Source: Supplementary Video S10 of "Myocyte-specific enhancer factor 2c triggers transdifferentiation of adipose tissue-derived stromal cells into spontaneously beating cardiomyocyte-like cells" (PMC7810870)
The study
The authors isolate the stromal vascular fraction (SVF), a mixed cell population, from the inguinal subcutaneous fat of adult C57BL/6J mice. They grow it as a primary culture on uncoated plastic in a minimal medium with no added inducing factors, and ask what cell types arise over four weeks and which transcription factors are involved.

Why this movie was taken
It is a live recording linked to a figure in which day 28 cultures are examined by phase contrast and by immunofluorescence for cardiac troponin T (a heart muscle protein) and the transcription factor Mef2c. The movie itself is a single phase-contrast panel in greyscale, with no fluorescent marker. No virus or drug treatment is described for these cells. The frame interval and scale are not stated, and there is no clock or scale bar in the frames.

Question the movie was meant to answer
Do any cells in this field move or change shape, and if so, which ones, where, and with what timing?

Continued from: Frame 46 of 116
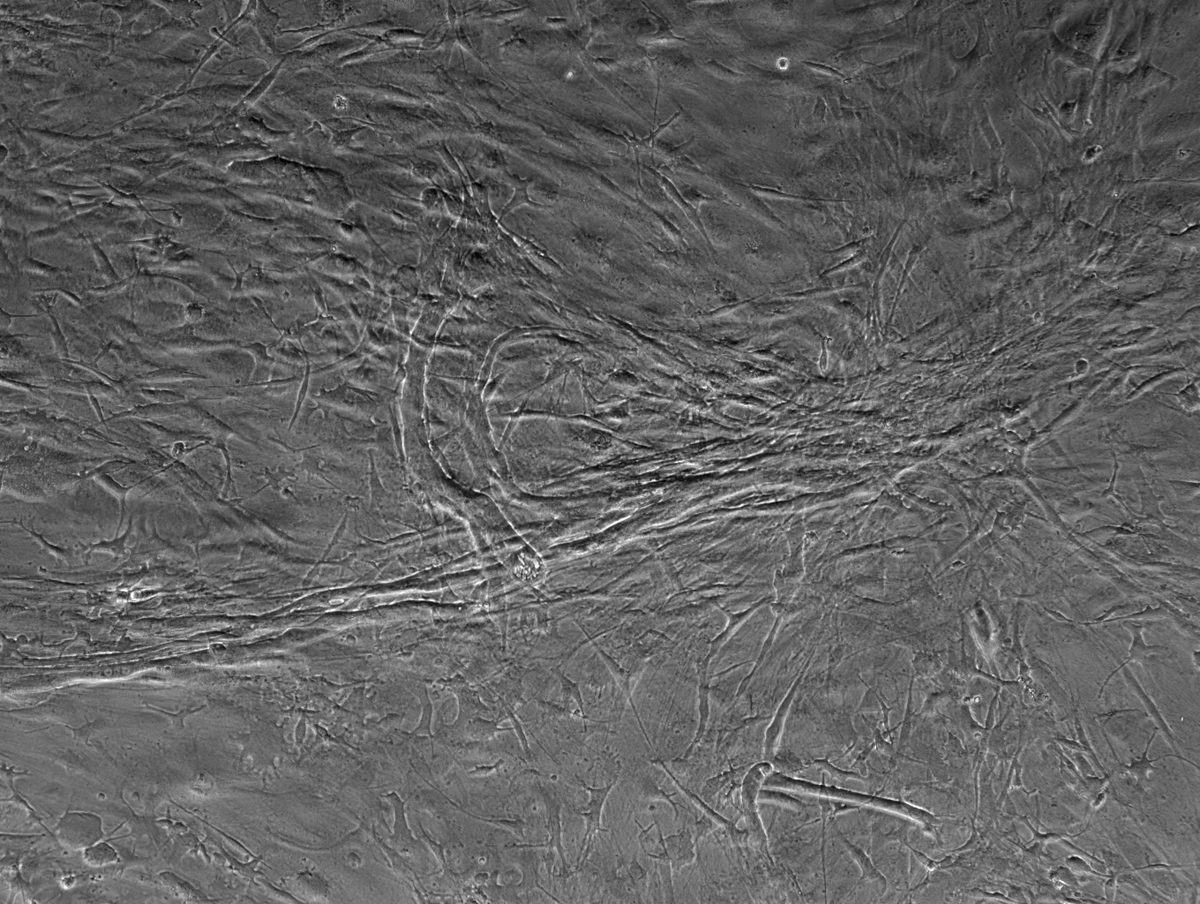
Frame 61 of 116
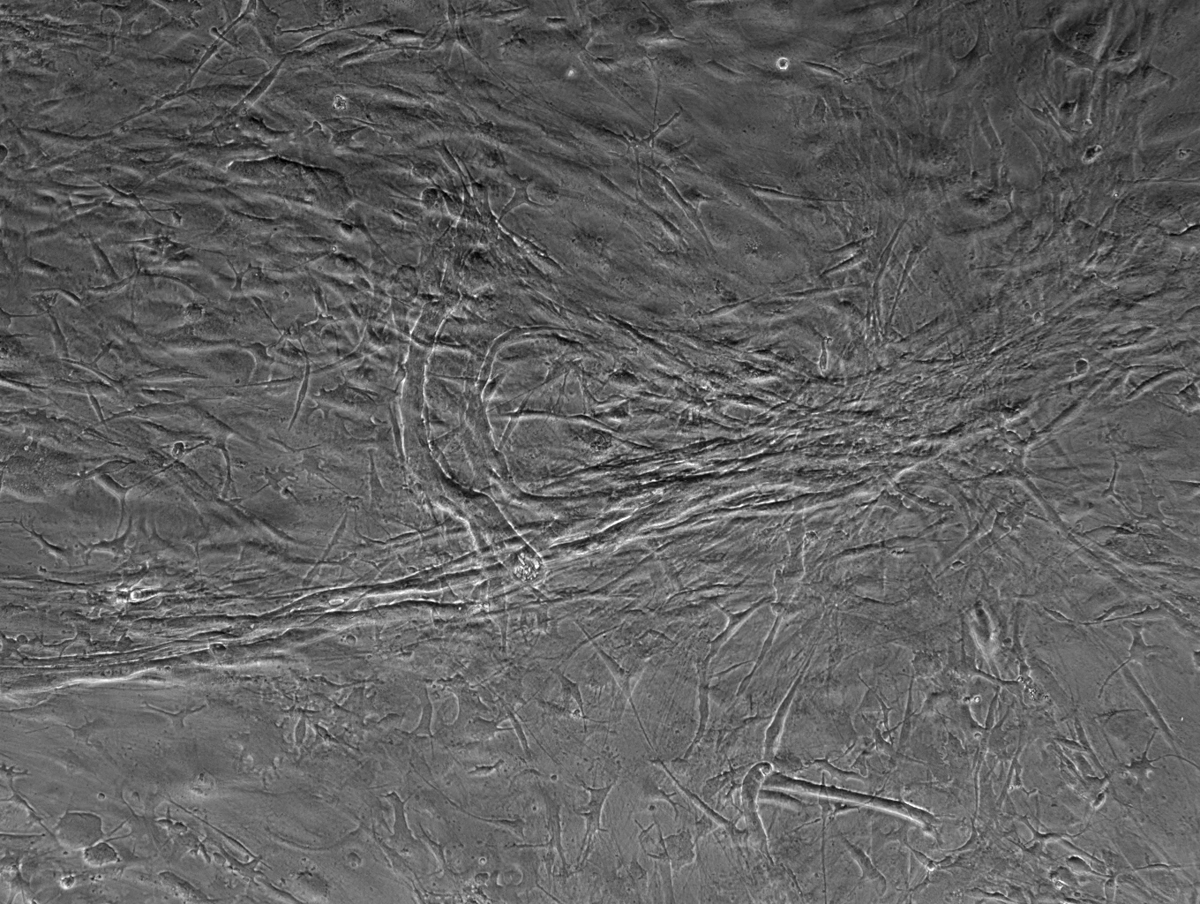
The outer curved tube rests from frame 46 to 61, while the slender element below the cord goes on contracting. The tube keeps its resting arc in every frame, so it recovered fully from its second contraction and shows no after-twitch. The slender element pulls toward the cord in frame 52, in frame 55 and again in frames 60 and 61, slipping back between pulls, and the adjacent cord strands move toward it each time.

If the tube is muscle-like, it is probably between activations, with calcium low and few myosin heads bound to actin. Its two earlier onsets were 25 frames apart, so an even rhythm would put the next near frame 68. The small element's spacing now ranges from three to seven frames, which suggests irregular spontaneous firing in place of a strict pacemaker. Its repeated pulls do not trigger the tube, so any coupling between them must be weak or absent.

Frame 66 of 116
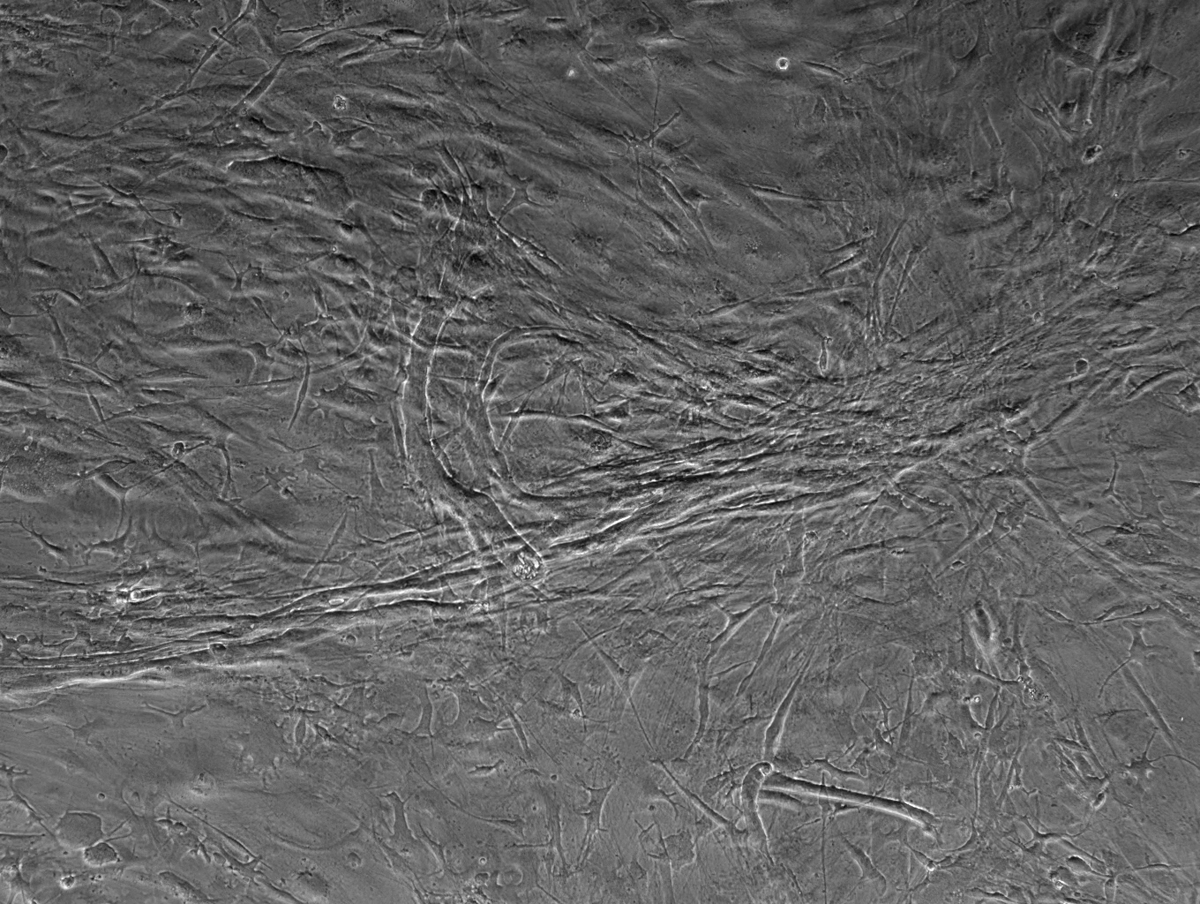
The outer curved tube is activated a third time at the end of this interval. It rests through frame 65, and in frame 66 both walls swing toward the inside of the bend, with the inner wall moving furthest, while the upper end and the end at the cord are drawn toward the middle. The granular body and the crossing cord are pulled toward the bend and the inner curved element follows weakly, as in the earlier events; the stout, branched element does not.

The slender element below the cord relaxed at frames 62 to 64 and is only starting to shift when the tube fires, so the tube was not simply towed by it.

Repeated shortening of one cell in the same direction favours spontaneous activation, probably through depolarisation and calcium release. The onsets are 25 and then 23 frames apart, so roughly periodic firing is plausible. Spontaneously active myotubes can also twitch repeatedly, so cardiac identity stays open. Relaxation is not yet visible.

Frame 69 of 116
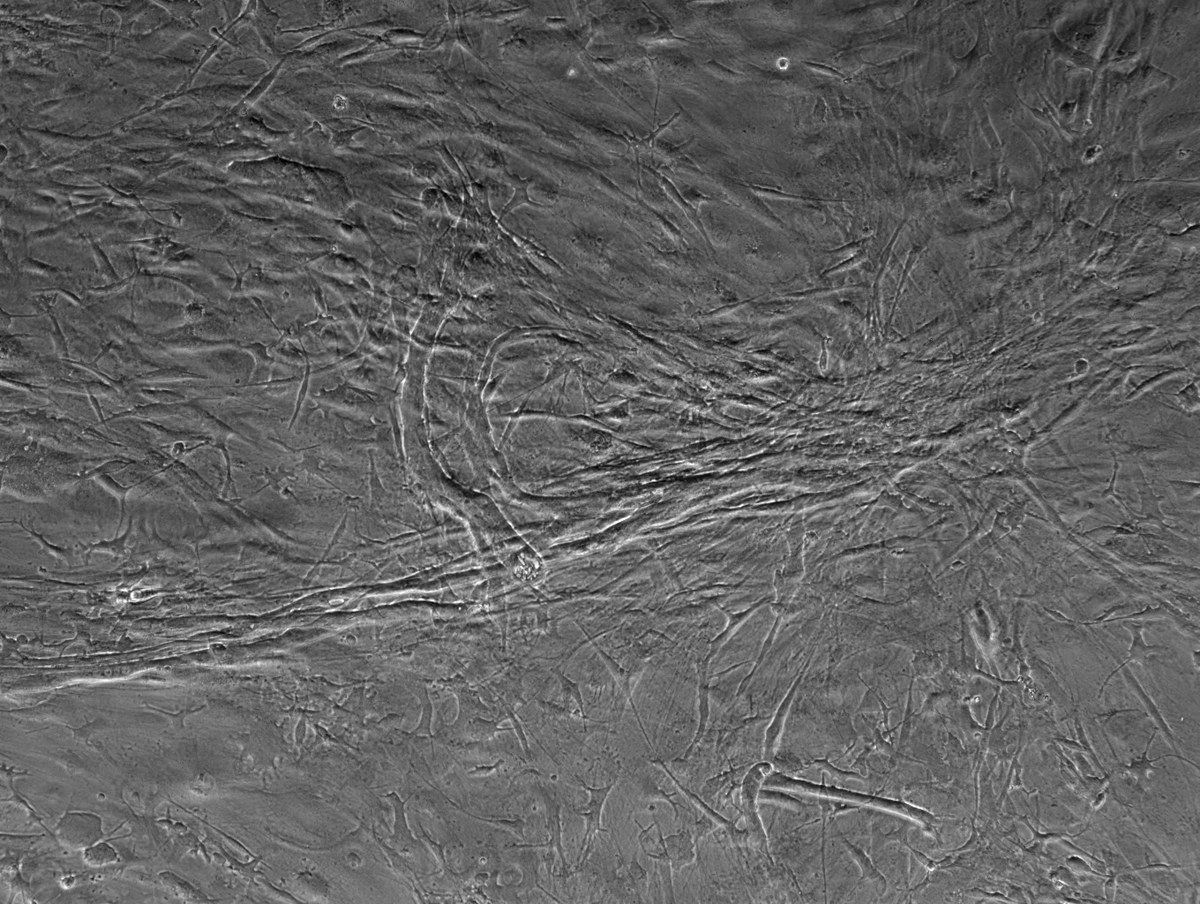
The outer curved tube relaxes from its third contraction, so all three events now have an onset and a recovery. Its walls keep about 70% of their displacement in frame 67 and about a sixth in frame 68, and are nearly at rest in frame 69. The granular body and the inner curved element are released with it.

This matches the second event closely: a sudden pull, then a graded return over two to three frames. Such a repeatable course suits a stereotyped calcium rise and reuptake in one excitable cell, with stretched matrix and attachments probably restoring its length.

The slender element below the cord pulls in frame 67, slips back in frame 68 and pulls again in frame 69, a shorter interval than any so far. It can evidently fire twice while the tube relaxes once. If the tube's spacing holds, its next onset should come near frames 89 to 91. Rhythm alone would not separate an immature cardiac-like cell from an active myotube.

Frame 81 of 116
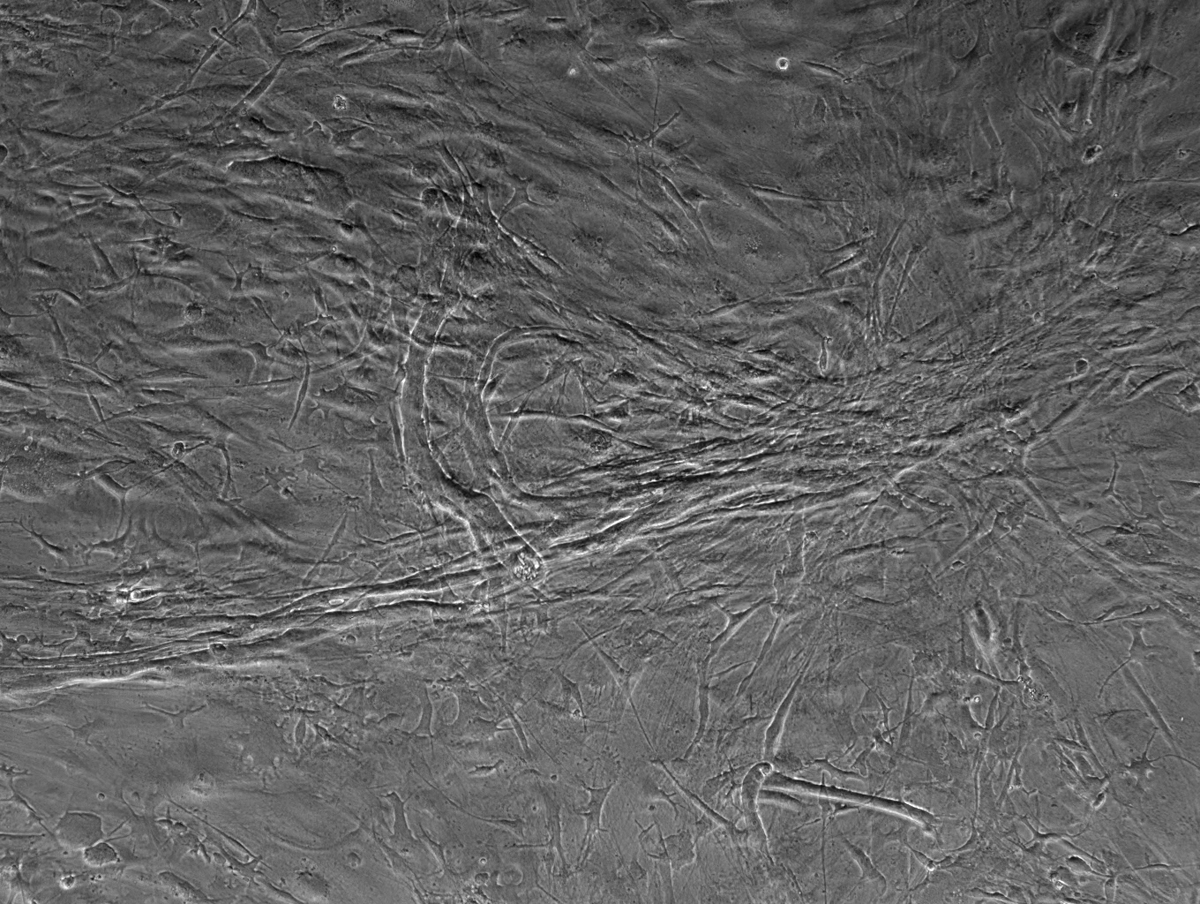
The outer curved tube rests from frame 69 to 81, while the slender element below the cord stays pulled for longer than before. That element remains drawn toward the cord from frame 69 to 72, creeping slightly further, and lets go in frame 73; it then makes an ordinary brief pull in frame 78. A sustained pull could mean that several activations fused before calcium was cleared, as happens when muscle is driven quickly, although the compressed recording could also be holding an old image of so small a movement.

The tube shows no pull in any frame here and keeps its resting arc down to the cord. If it is muscle-like, it is probably holding calcium in its stores and drifting back toward threshold. The cord moves only where strands lie beside the slender element, and follows it passively. The stout, branched element stays still. The tube's quiet fits the expected onset near frames 89 to 91 but does not yet test it.

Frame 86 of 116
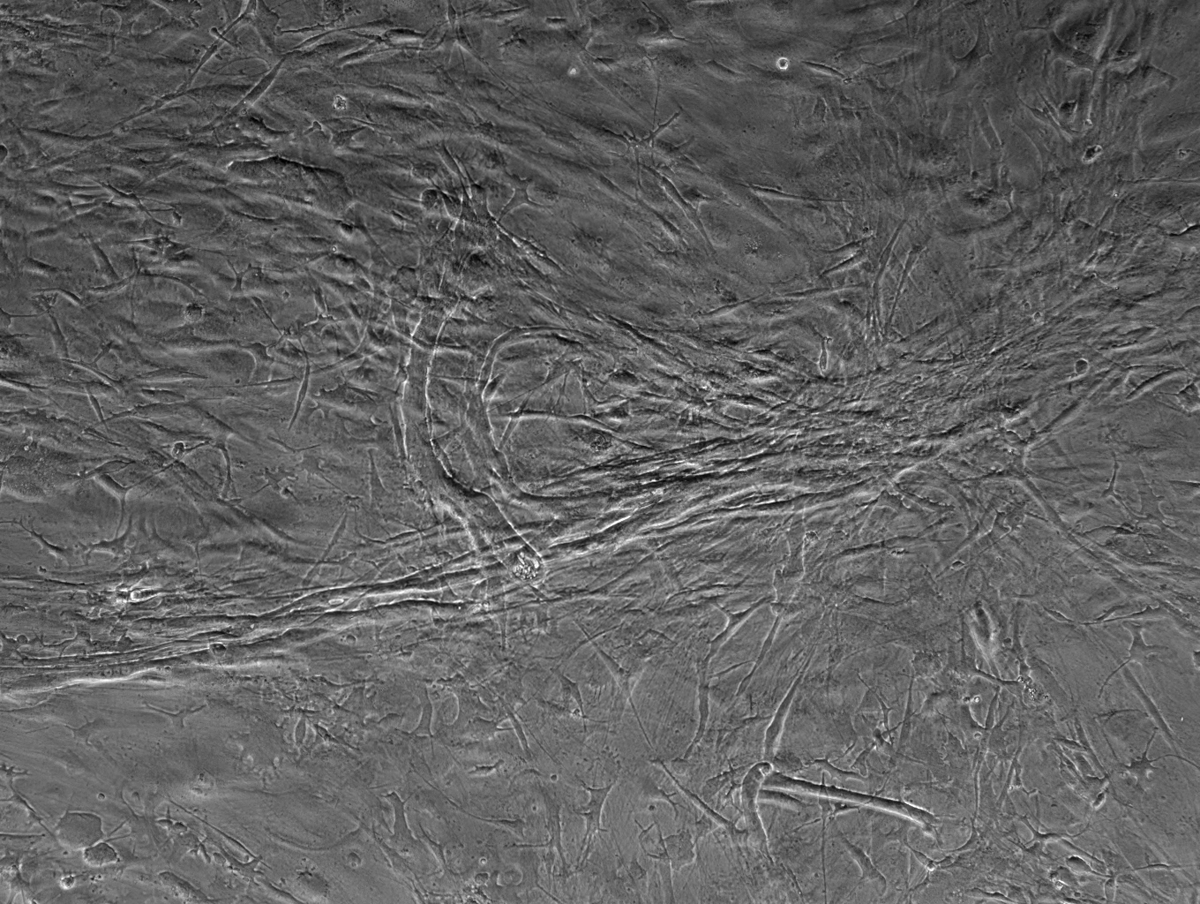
The outer curved tube is activated a fourth time, just as this interval ends. It rests through frame 85, and in frame 86 both walls swing toward the inside of the bend, with the ends drawn toward the middle and the tube slightly wider. The granular body and the crossing stretch of cord are pulled toward the bend and the inner curved element is weakly dragged, so the force reaches attached neighbours and fades with distance.

The slender element below the cord pulls in frame 83 and again in frame 85, and is still drawn in at frame 86. It starts before the tube, but most of its earlier pulls had no tube twitch after them, so it is unlikely to be the trigger.

The tube's gaps are now 25, 23 and 20 frames, which suggests repeated but not strictly even firing. Its membrane or calcium stores may be reaching threshold sooner each time, although three gaps are too few for a trend. Relaxation has not yet been seen.

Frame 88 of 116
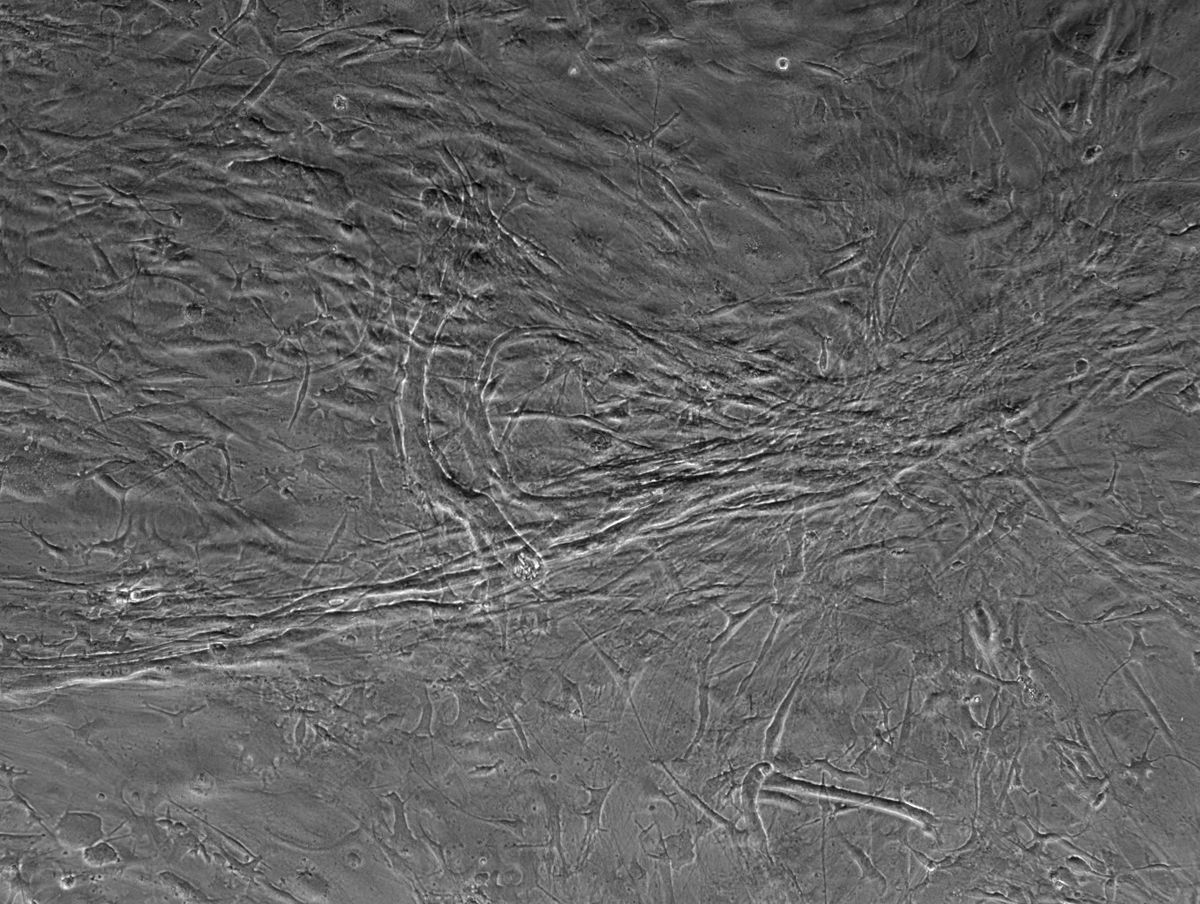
The outer curved tube relaxes after its fourth contraction. Its walls keep about half of their displacement in frame 87 and about a tenth in frame 88. The granular body and the inner curved element return with it, and the slender element below the cord also relaxes over these two frames.

The course resembles the second and third events, except that slightly less displacement remains one frame after the onset. A similar calcium rise and reuptake could be sampled a little later each time, or relaxation could be getting faster; the frames cannot separate these. The wait before each activation varies more than the twitch does, which fits a stereotyped contraction with a looser trigger. The full return of shape again suits elastic recoil in an anchored fibre. Gaps of 20 to 25 frames would place another onset near frames 106 to 111; cell identity stays open.

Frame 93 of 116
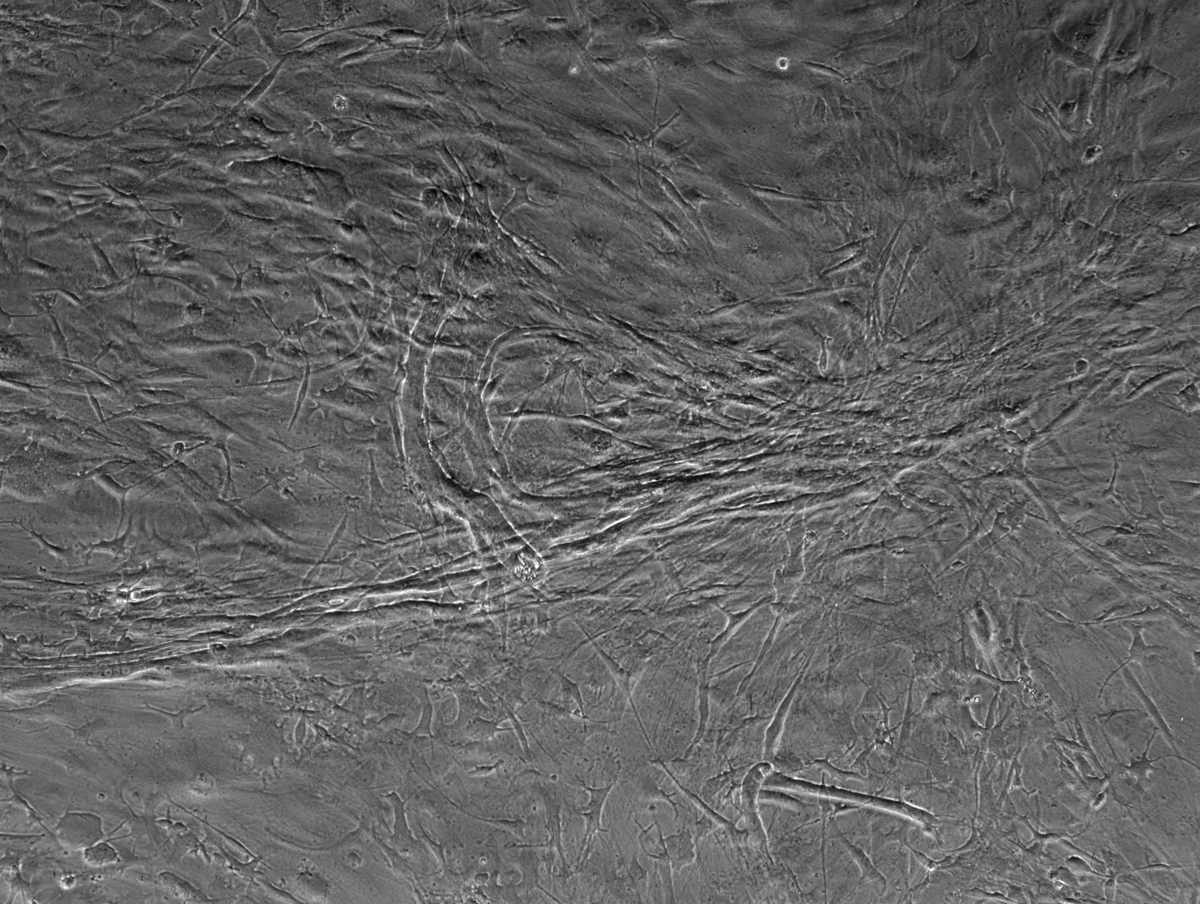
The outer curved tube rests after its fourth contraction, while the slender element below the cord makes two quick pulls. The tube loses the last trace of displacement by about frame 90 and keeps its resting arc to frame 93, with no after-twitch. The slender element is drawn toward the cord in frame 91, slips back in frame 92 and is pulled again in frame 93, each time with the nearest cord strands moving toward it.

If the tube is muscle-like, calcium has probably been cleared well enough that one activation does not set off another. The slender element behaves differently, firing again within two frames, so it probably has a shorter recovery time or a second release of calcium before the first is spent. The cord away from these sites, its bright cell cluster and the stout, branched element hold still. The tube's short pause does not test the expected onset near frames 106 to 111.

